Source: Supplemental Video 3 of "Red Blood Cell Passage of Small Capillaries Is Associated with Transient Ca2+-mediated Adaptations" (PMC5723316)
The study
The authors stimulate red blood cells mechanically (osmotic swelling, touch with a micropipette, microfluidic constrictions), measure calcium inside them, and then image red blood cells in the capillaries of living mice.

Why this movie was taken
It is part of the in vivo experiments. Mouse red blood cells were stained outside the body with the calcium dye Fluo-4 (brighter when calcium rises), then transfused into an anaesthetised C57BL/6 mouse with a dorsal skinfold chamber. The movie shows a labelled cell passing a capillary bifurcation and entering the vessel whose calibre decreases; a companion movie shows the branch of constant calibre as control. No drug was given. Single panel, widefield fluorescence, 40x water objective; the 'fire' colours show intensity (dark = low, yellow/white = high). Acquired at 212 images per second (about 4.7 ms per image); no clock or scale bar is visible. Vessel walls are not marked.

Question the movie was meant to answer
Does the calcium signal of a red blood cell change as it travels through a capillary that narrows, and if so, when and where?

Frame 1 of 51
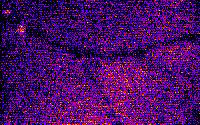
Mouse red blood cells are passing through a living skin capillary, and the few cells carrying Fluo-4 report their own calcium as they travel among unlabelled host cells. The capillary itself probably shows as the darker curved track, since haemoglobin in the unlabelled cells absorbs light and the lumen lacks the weak fluorescence of the surrounding tissue.

A resting red cell holds free calcium at tens of nanomolar, against more than a millimolar in plasma, because its membrane is barely permeable and the plasma membrane Ca²⁺ pump extrudes what leaks in. With no nucleus or internal calcium store, a fast rise would have to come mainly through membrane channels; Piezo1 is a candidate, since red cells take up calcium through it when stretched [PMC4456639]. Calcium entry can open the Gardos K⁺ channel, so that KCl and water leave, but modelling of a single transit predicts a volume change of only about 1 part in 100,000, too small and too slow to ease passage [PMC7928492]. The narrowing branch tests whether squeezing triggers such entry.

At this moment a labelled cell lies at the upstream end of the track, a small spot only modestly above a noisy background, and a second, fainter spot nearby may be another labelled cell. The signal gives a starting level but not a calibrated calcium concentration, because single-wavelength Fluo-4 brightness also varies with dye load, focus and cell orientation.

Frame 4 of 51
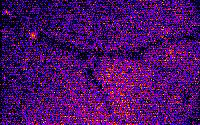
Plasma flow is carrying the labelled red cell down the feeding capillary toward the fork, and its Fluo-4 signal shows no change beyond the frame-to-frame flicker. The cell advances in nearly equal steps along the dark track, covering roughly two of its own widths in about 14 ms. If it is a typical mouse red cell about 6 µm across, that is a little under 1 mm/s, plausible for capillary flow. The steady pace gives no sign that it is yet being held up by a constriction, so this stretch serves as the calcium baseline before the fork.

The fainter spot upstream stays in place while this cell moves, so it is probably a stalled labelled cell or autofluorescent tissue rather than a second cell in transit.

Dark patches now also mark a side branch leaving the main track, probably unlabelled red cells absorbing light as they enter it, which helps locate the bifurcation ahead. Which branch narrows cannot be told yet.

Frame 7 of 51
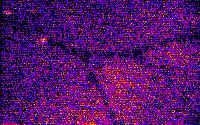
The labelled red cell is still being carried toward the fork at a nearly unchanged pace, covering a little under two of its widths in about 14 ms, and its calcium shows no sustained change. Its Fluo-4 signal brightens, dims and brightens again between successive images, within the noise and possibly helped by tumbling. The slightly elongated outline now is no firmer evidence of deformation.

Dark segments just ahead of the cell advance with it, probably unlabelled red cells travelling in the same file. A dark patch in the side branch also drifts away from the fork, seemingly more slowly than the labelled cell. This supports reading these patches as haemoglobin-absorbing cells and suggests that both routes beyond the fork may be perfused. Capillary forks commonly divide red cells unequally according to branch flow, but the labelled cell has not yet reached the split, so this remains its pre-constriction baseline.

The faint upstream spot stays almost in place.

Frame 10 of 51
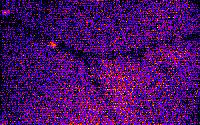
Flow continues to carry the labelled red cell toward the fork, with no sign that it is being held up or that its calcium is rising. It advances nearly two of its widths in 14 ms, in similar steps. The Fluo-4 spot looks longer and tilted in one image, then compact with fewer bright pixels, a change no larger than the flicker; tumbling or focus could produce it without any calcium movement.

Unlabelled cells, seen as dark haemoglobin absorption, travel just ahead of it. One dark patch keeps moving down the side branch, while another now appears far along the continuing branch, strengthening the case that both outlets carry red cells. Which one narrows is still unresolved.

The faint upstream spot stays within about a fifth of a cell width of its first position and lies beside the vessel track. It is therefore fixed, as tissue autofluorescence or an arrested cell would be, and is not part of the traffic.

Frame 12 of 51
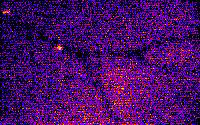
The labelled red cell is still being carried freely down the feeding vessel. It covers a little over one of its widths in 9 ms, the same pace as before, so nothing suggests a new resistance.

Its Fluo-4 signal now has a few much brighter pixels in a smaller core. This could be the start of calcium entry, but it lasts a single image, and the fixed spot upstream brightens in that same image. Noise, focus or cell orientation explains it as well as calcium does, so only persistence over the next steps would make it a rise.

Unlabelled cells, seen by haemoglobin absorption, lie ahead of it near the fork and apparently also behind it, consistent with file-like capillary traffic. Absorbing patches in the side branch keep moving, at a little over half the pace of cells in the feeding vessel. That means slower flow there, though slow flow alone does not show which branch narrows.

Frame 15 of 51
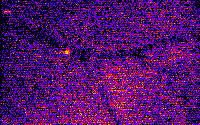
The labelled red cell is nearing the fork and beginning to slow, while its calcium shows no reliable change. It advances about one and a half widths in 14 ms, roughly a fifth slower than at the start. The gap to the haemoglobin absorption ahead shrinks because that shadow sits at the junction itself, where the blood column is broad and stays dark as cells pass through; it need not be a stationary cell blocking the file. Flow divides at a fork, and red cells elsewhere have been seen to slow near its apex [PMC13351919], so slowing here does not require any narrowing. The labelled cell has not reached either branch.

The brightening I flagged does not persist in the next image, and Fluo-4 then ends with a compact bright core. Illumination across the whole field rises by about a tenth over the same images, and once that and the local background are allowed for, the cell's signal is flat. The core therefore fits shared light, noise or the cell turning edge-on better than calcium entry.

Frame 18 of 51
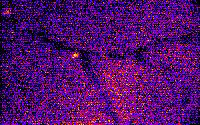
Flow has brought the labelled red cell to the mouth of the fork, still without a stop. It covers about one and a half widths in 14 ms, as before, and closes on the haemoglobin shadow at the junction. That shadow stretches toward the side branch, probably as an unlabelled cell turns in.

A dark streak of unlabelled cells now lies behind and partly alongside the labelled cell, which seems to hug the side-branch wall. The feeding vessel may therefore fit overlapping cells, so my file-like description was probably too strict. In other capillary networks, a cell's position across the vessel biases its exit; here that would favour the side branch.

Fluo-4 dips in one image, then shows a bright core in the next two, while illumination of the whole field is near a peak. Allowing for that and for the local background, the cell still carries about its starting signal, so there is no calcium rise to report at the fork mouth, and no squeeze is evident.

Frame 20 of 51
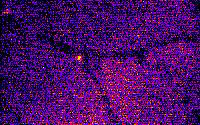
The labelled red cell is slowing and turning toward the side branch at the mouth of the fork, where flow divides and cells commonly lose speed. It covers a little under one of its widths in 9 ms, slower than on the approach, and its path bends away from the main track.

Unlabelled cells, seen by haemoglobin absorption, appear to slide past it along the opposite wall and on into the continuing branch, which supports overlapping traffic in the feeding vessel. The dark patch ahead thins and reaches further down the side branch, so the unlabelled cell that was turning in is probably clearing the split.

Fluo-4 dims a little, then returns as a compact, bright core. The light is now more concentrated than upstream, but above its local background the cell's signal is at most slightly higher than at the start, within the scatter. A more edge-on or better-focused cell would look small and bright without any calcium entry, and no squeeze is resolved.

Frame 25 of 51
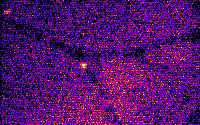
The labelled red cell has committed to the side branch and travels through its entrance at about half its approach speed or less, covering about one and a half of its widths in 24 ms in small steps. Because the movie follows a cell into the narrowing vessel, the side branch must be the one that narrows, and its absorbing blood column is indeed about a fifth narrower than the feeding vessel's near the fork. Unlabelled cells in the continuing branch move at much the same pace as those in the side branch. The slowing therefore probably reflects the feeding flow dividing between two outlets rather than extra resistance in the narrow one.

Its Fluo-4 signal fluctuates but is often spread over a broader area than the compact core at the fork, and ends with its brightest core so far. Illumination of the field is rising too, yet above its local background the cell's signal is now roughly a fifth higher than on the approach. This is the first real hint of a rise. Calcium entry, perhaps through stretch-sensitive channels, could produce it; slower motion also reduces blur, and fewer absorbing cells may overlie the cell. No squeezed shape is resolved.

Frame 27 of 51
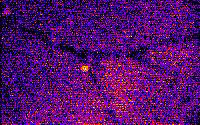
The labelled red cell continues slowly through the entrance of the narrowing branch, and its Fluo-4 signal now stays high across three consecutive images. It covers a little over half of its width in 9 ms, the same reduced pace as before, so resistance is not visibly increasing and the cell has not stalled. An unlabelled cell a little ahead, seen by haemoglobin absorption, creeps forward at a similar rate, while the absorbing file in the feeding vessel moves faster. This supports slow flow in the whole branch rather than friction on this one cell.

The bright area is at least as broad as before. Illumination of the whole field peaks in this interval and accounts for part of the brightness, but allowing for it and for the local background, the cell remains about a quarter above its approach level. The persistence strengthens the case for raised calcium, perhaps through membrane channels opened as the cell bends into the branch. Less motion blur, better focus or less overlying haemoglobin could still contribute. The outline remains compact, so entry into the branch, not a resolved squeeze, is what accompanies the signal.

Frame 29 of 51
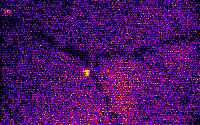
The labelled red cell keeps moving down the narrowing branch without stalling, and its signal reaches its highest level so far. It advances about three-quarters of its width in 9 ms, slightly faster than before, so nothing yet shows it meeting a section that holds it. The unlabelled cell ahead also moves on, its haemoglobin shadow thinning further down the branch. More unlabelled cells are packed in the feeding vessel, and one may be turning in behind the labelled cell.

Fluo-4 dips, then returns as a dense bright core with a narrower leading part, drawn out along the branch. The field as a whole dims by about a tenth over the same images, so this brightening belongs to the cell: above its local background it is now roughly half again as bright as on the approach. The drawn-out front could be a first sign of conforming to a smaller lumen, which would concentrate dye in projection even without calcium entry; one noisy image cannot establish it. Calcium entry through membrane channels on entering the branch is plausible, but better focus or less overlying haemoglobin would also raise the signal.

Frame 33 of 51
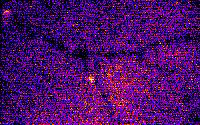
The labelled red cell keeps drifting down the narrowing branch at its slow pace, about one and a half of its widths in 19 ms. It has not stalled, so the lumen is not visibly holding it up. The drawn-out front I noted earlier does not last: the outline broadens, then becomes compact and irregular, which fits tumbling or noise better than lasting deformation in a tighter lumen.

Fluo-4 stays bright through most of the interval, about 40 to 50% above its approach level once background is allowed for, then weakens in the last image. The plasma membrane Ca²⁺ pump generally works too slowly to clear calcium in 5 ms, so focus, orientation or noise is the likelier cause unless the drop persists. The cell is also moving toward brighter tissue, which adds to its apparent brightness.

Behind it, the junction shows a rounded haemoglobin shadow, but this place is dark nearly all the time, since the blood column is broad there. It shows dense traffic rather than one cell waiting at the split, while others still fill the continuing branch.

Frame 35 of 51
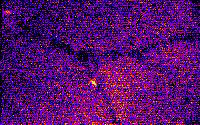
The labelled red cell keeps moving down the narrowing branch, and its signal stays above its approach level but is no longer climbing. The core looks dense and very bright again by the end, yet illumination of the whole field rises by nearly a tenth over these images and the surrounding tissue is brighter here. Allowing for both, the cell's own signal is slightly lower than in the branch entrance. The flicker down and up is better explained by focus, orientation, noise and shared light than by calcium being pumped out or entering afresh.

The cell covers about two-thirds of its width in 9 ms, within its range in this branch, so the vessel is still not visibly stopping it. Its outline becomes slanted and somewhat elongated, which could mean that it is folding to fit a smaller lumen, or just turning. Either would concentrate dye along the line of sight and add brightness without calcium entry.

At the fork, the haemoglobin shadow of unlabelled cells still marks the junction and shifts a little toward the side branch, as cells keep passing through.

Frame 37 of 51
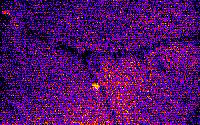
The labelled red cell keeps moving down the narrowing branch without stalling, and its calcium signal stays above its approach level with no clear further step. It covers a little under one of its widths in 9 ms, slightly faster than at the branch entrance. The very bright core of the last note gives way to a compact, more even patch of Fluo-4 signal, so that peak was probably noise, shared light or orientation rather than a new burst of entry. The slant I read as possible folding also rounds off at once, which favours turning over lasting deformation.

At the fork, the haemoglobin shadow stretches into a tongue pointing down the side branch, as if an unlabelled cell is now turning in. Shadows in the feeding vessel advance about one and a half times as fast as the labelled cell, while those in the continuing branch move at about its own pace. Slow flow is therefore shared by both outlets, as expected where one stream divides.

The fixed upstream spot does not move, but a faint patch emerges beside it within the feeding vessel, possibly another labelled cell arriving.

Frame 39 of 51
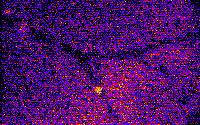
The labelled red cell keeps moving down the narrowing branch, and its calcium signal stays raised, at about a quarter above its approach level once background is allowed for and somewhat below its peak near the branch entrance. It covers about two-thirds of its width in 9 ms, so the lumen is still not visibly slowing it. Its Fluo-4 signal peaks in a small core for one image, then spreads into a broader patch, a swing that fits turning or noise better than a new burst of entry.

Behind it, the unlabelled cell's tongue of haemoglobin absorption has extended well into the branch, confirming that host cells follow the same route.

Upstream, the faint, diffuse patch that emerged beside the fixed spot travels along the feeding vessel by roughly one cell width in 9 ms. It is probably a second labelled cell, and its diffuse look suggests that it is out of focus or lying flat; dye load could also differ.

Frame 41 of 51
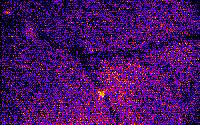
The labelled red cell keeps travelling down the narrowing branch with its calcium signal still raised and no clear new step. It covers nearly one of its widths in 9 ms, so it has still not met a section that holds it. Its Fluo-4 core briefly becomes brighter and elongated along the branch, then loosens again in the next image, which fits turning or noise better than a squeeze or a pulse of entry.

The faint patch in the feeding vessel keeps advancing, by a little over one cell width, with an unlabelled cell's haemoglobin shadow just ahead. This coordinated motion strengthens its reading as a second labelled cell. It looks dimmer than the first cell did here only because its light is spread over a wider area: summed over the whole patch it carries about as much. Focus or a flatter orientation explains that better than lower calcium before the fork.

At the fork, the absorbing tongue thins as host cells probably spread down the branch, while another shadow arrives behind it at a faster pace.

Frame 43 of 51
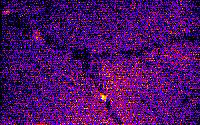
The labelled red cell keeps moving down the narrowing branch with its calcium signal still raised. It covers about two-thirds of its width in 9 ms, and a small shadow of haemoglobin absorption just ahead moves in step with it, probably an unlabelled cell carried by the same slow flow. Fluo-4 contracts to a smaller patch, then ends as a dense, very bright core. Similar cores have come and gone, and the tissue around it is now brighter, so this fits turning or focus better than new calcium entry, and no lasting squeeze is resolved.

The second labelled cell travels more than one and a half times as fast in the feeding vessel, behind its own unlabelled neighbour. It becomes more distinct, with a few brighter pixels, while still short of the fork, so its faint look was at least partly focus or orientation.

At the fork, the haemoglobin shadow still fills the junction and extends into the side branch. Unlabelled cells probably keep entering in turn, without any single one being seen to wait there.

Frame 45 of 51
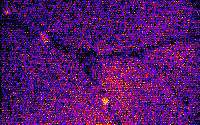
The labelled red cell continues down the narrowing branch at its slow, even pace, covering a little under one of its widths in 9 ms, and its calcium signal remains raised without a new step. The very bright Fluo-4 core loosens into a broader, less intense patch, so this peak, like the earlier ones, was probably turning, focus or noise rather than a burst of entry. Neither a stall nor a lasting squeeze is visible.

The second labelled cell still travels more than one and a half times as fast toward the fork. It stays distinct, but its signal spreads into a patch drawn out across the vessel, as a tilted disc might look, instead of gathering into a core. Added up over that larger patch, its light is about what the first cell showed in the same stretch, so nothing suggests a lower calcium level.

At the fork, the dense haemoglobin shadow thins as one part extends down the side branch, while absorption in the continuing branch now forms a nearly unbroken line. Unlabelled cells are therefore probably leaving by both outlets.

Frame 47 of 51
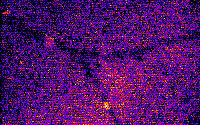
The labelled red cell continues down the narrowing branch without stalling, covering about four-fifths of its width in 9 ms, and its calcium signal appears to stay raised. Its Fluo-4 patch becomes compact, then ends as a smaller core with scattered bright pixels. Similar contractions have reversed within an image or two, so turning, focus or noise explains this better than calcium being pumped out or a lasting squeeze.

The second labelled cell still moves about one and a half times as fast in the feeding vessel, now between unlabelled cells ahead and behind. Its tilted outline rounds into an even, dim patch, consistent with a disc turning as it flows. It lacks a bright core because its light is more spread out than the first cell's, not because there is clearly less of it, so lower calcium need not be invoked.

The nearly unbroken haemoglobin line in the continuing branch separates into patches, probably because plasma gaps now space the unlabelled cells there, while the side-branch shadow moves onward.

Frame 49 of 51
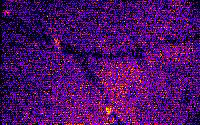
The labelled red cell is still carried down the narrowing branch without stalling, and its calcium signal stays raised. It covers nearly one of its widths in 9 ms, in even steps. The Fluo-4 signal gathers into a denser, bright core over two images, so the scattered look of the last note reversed. This again fits turning, focus or noise better than calcium being pumped out. With brighter tissue around it, the gain is no proof of fresh entry, and no squeeze is resolved.

The second labelled cell nears the fork at nearly one and a half times the first cell's pace, only slightly slower than before, so it shows no clear hold-up yet. Its round patch narrows into a tilted streak with a few brighter pixels, as a disc turning toward edge-on might. One such image cannot show a calcium rise.

Haemoglobin absorption again forms a nearly continuous line into the continuing branch, so the plasma gaps I inferred were brief or only noise. The side-branch shadow moves on.

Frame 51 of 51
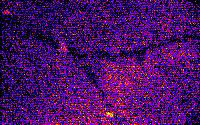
The labelled red cell leaves the record still moving down the narrowing branch with its calcium signal apparently raised. It covers about two-thirds of its width in 9 ms, and its Fluo-4 core stays bright but becomes broader across the branch. A cell gripped by a tight lumen should lengthen along it, so turning or noise fits better.

The second labelled cell keeps approaching the fork somewhat faster than the first cell moves, without a clear change of pace. Its bright streak reverts to a dim, rounded patch, giving no sustained rise just before the fork.

Unlabelled cells' haemoglobin shadow reaches further down the side branch and along the continuing branch, so both outlets still carry red cells.

Overall, the first cell's signal, taken above its local background, rises by about a third at the branch entrance and then settles about a fifth above its approach level; much of its brighter look further down comes from brighter tissue. Mechanically triggered calcium entry is plausible. A cell entering the constant-calibre branch in the companion movie also brightens by about a fifth around the fork, so narrowing cannot be separated here from branching, focus or uneven lighting.

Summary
Flow carries a Fluo-4-loaded mouse red cell among unlabelled host cells, seen by haemoglobin absorption, through a capillary fork. With no nucleus or internal calcium store, it would need calcium entry across its membrane for any fast rise.

From 0 to about 90 ms, the cell runs down the feeding vessel and slows toward the fork. Its signal flickers, partly because illumination of the whole field rises and falls by up to a tenth about every 50 ms, but above its local background it does not clearly change. It turns into the side branch at about 90 ms, at less than half its approach speed, then recovers to roughly 60%. The signal climbs as it enters and is about a third above its approach level from about 110 to 155 ms. It then settles at about a fifth above until the end at about 235 ms, without a stall or a resolved squeeze.

Host cells leave by both outlets at similar speeds. A second labelled cell enters the feeding vessel at about 165 ms and does not reach the fork. Calcium entry is plausible but not proven.

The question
Partly. The labelled cell's Fluo-4 signal does increase, at the fork exit and the entrance of the narrowing branch (frames 21–29), with no change beyond scatter before that (frames 1–20) and no further step deeper in the branch, where it eases slightly (frames 36–50). The cell looks brighter still at the end mainly because the surrounding tissue is brighter.

The movie does not show that narrowing is the cause. The side branch's blood column is about a fifth narrower than the feeding vessel's near the fork, so the rise coincides with entry into a smaller lumen. But in the companion constant-calibre movie one cell also brightens by about a fifth around the fork, then stays about a tenth above its start. That rise is smaller, but the two cells' ranges overlap. Focus, orientation, slower motion and uneven lighting could add signal in both. Many cells, a ratiometric dye and measured lumen widths are needed.

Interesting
1. The cell slows just as much as its neighbours. Host cells move at about 60% of feeding-vessel speed in both outlets, and the control cell slows too, so divided flow explains the slowing without extra resistance from narrowing. Outflow speeds also tend to be equal at diverging brain capillary forks [PMC6750893]. Along the side branch the cell speeds up by about a third (frames 24–50), though its blood column shows no steady taper. The speeds are fairly certain; the reason for the acceleration is a guess. Label plasma and measure lumen width against cell speed.

2. The second labelled cell (frames 39–51) looks dimmer than the first did in the same stretch (frames 3–12), yet its summed light is about equal and only spread over a wider area. Peak brightness in one image therefore misleads about calcium when cells turn or leave focus; fairly certain for this pair. Confirm with a ratiometric dye or a calcium-insensitive reference dye.

3. Plasma gaps between host cells close up as they reach the fork, where the blood column stays dark almost throughout (frames 25–51). Cells probably pack together as flow slows, but no single cell is seen to wait there. Packing could bend or shear cells before any narrowing and trigger early calcium entry; that role is a guess. Relate time spent at the fork to calcium change at forks with equal or unequal branches.

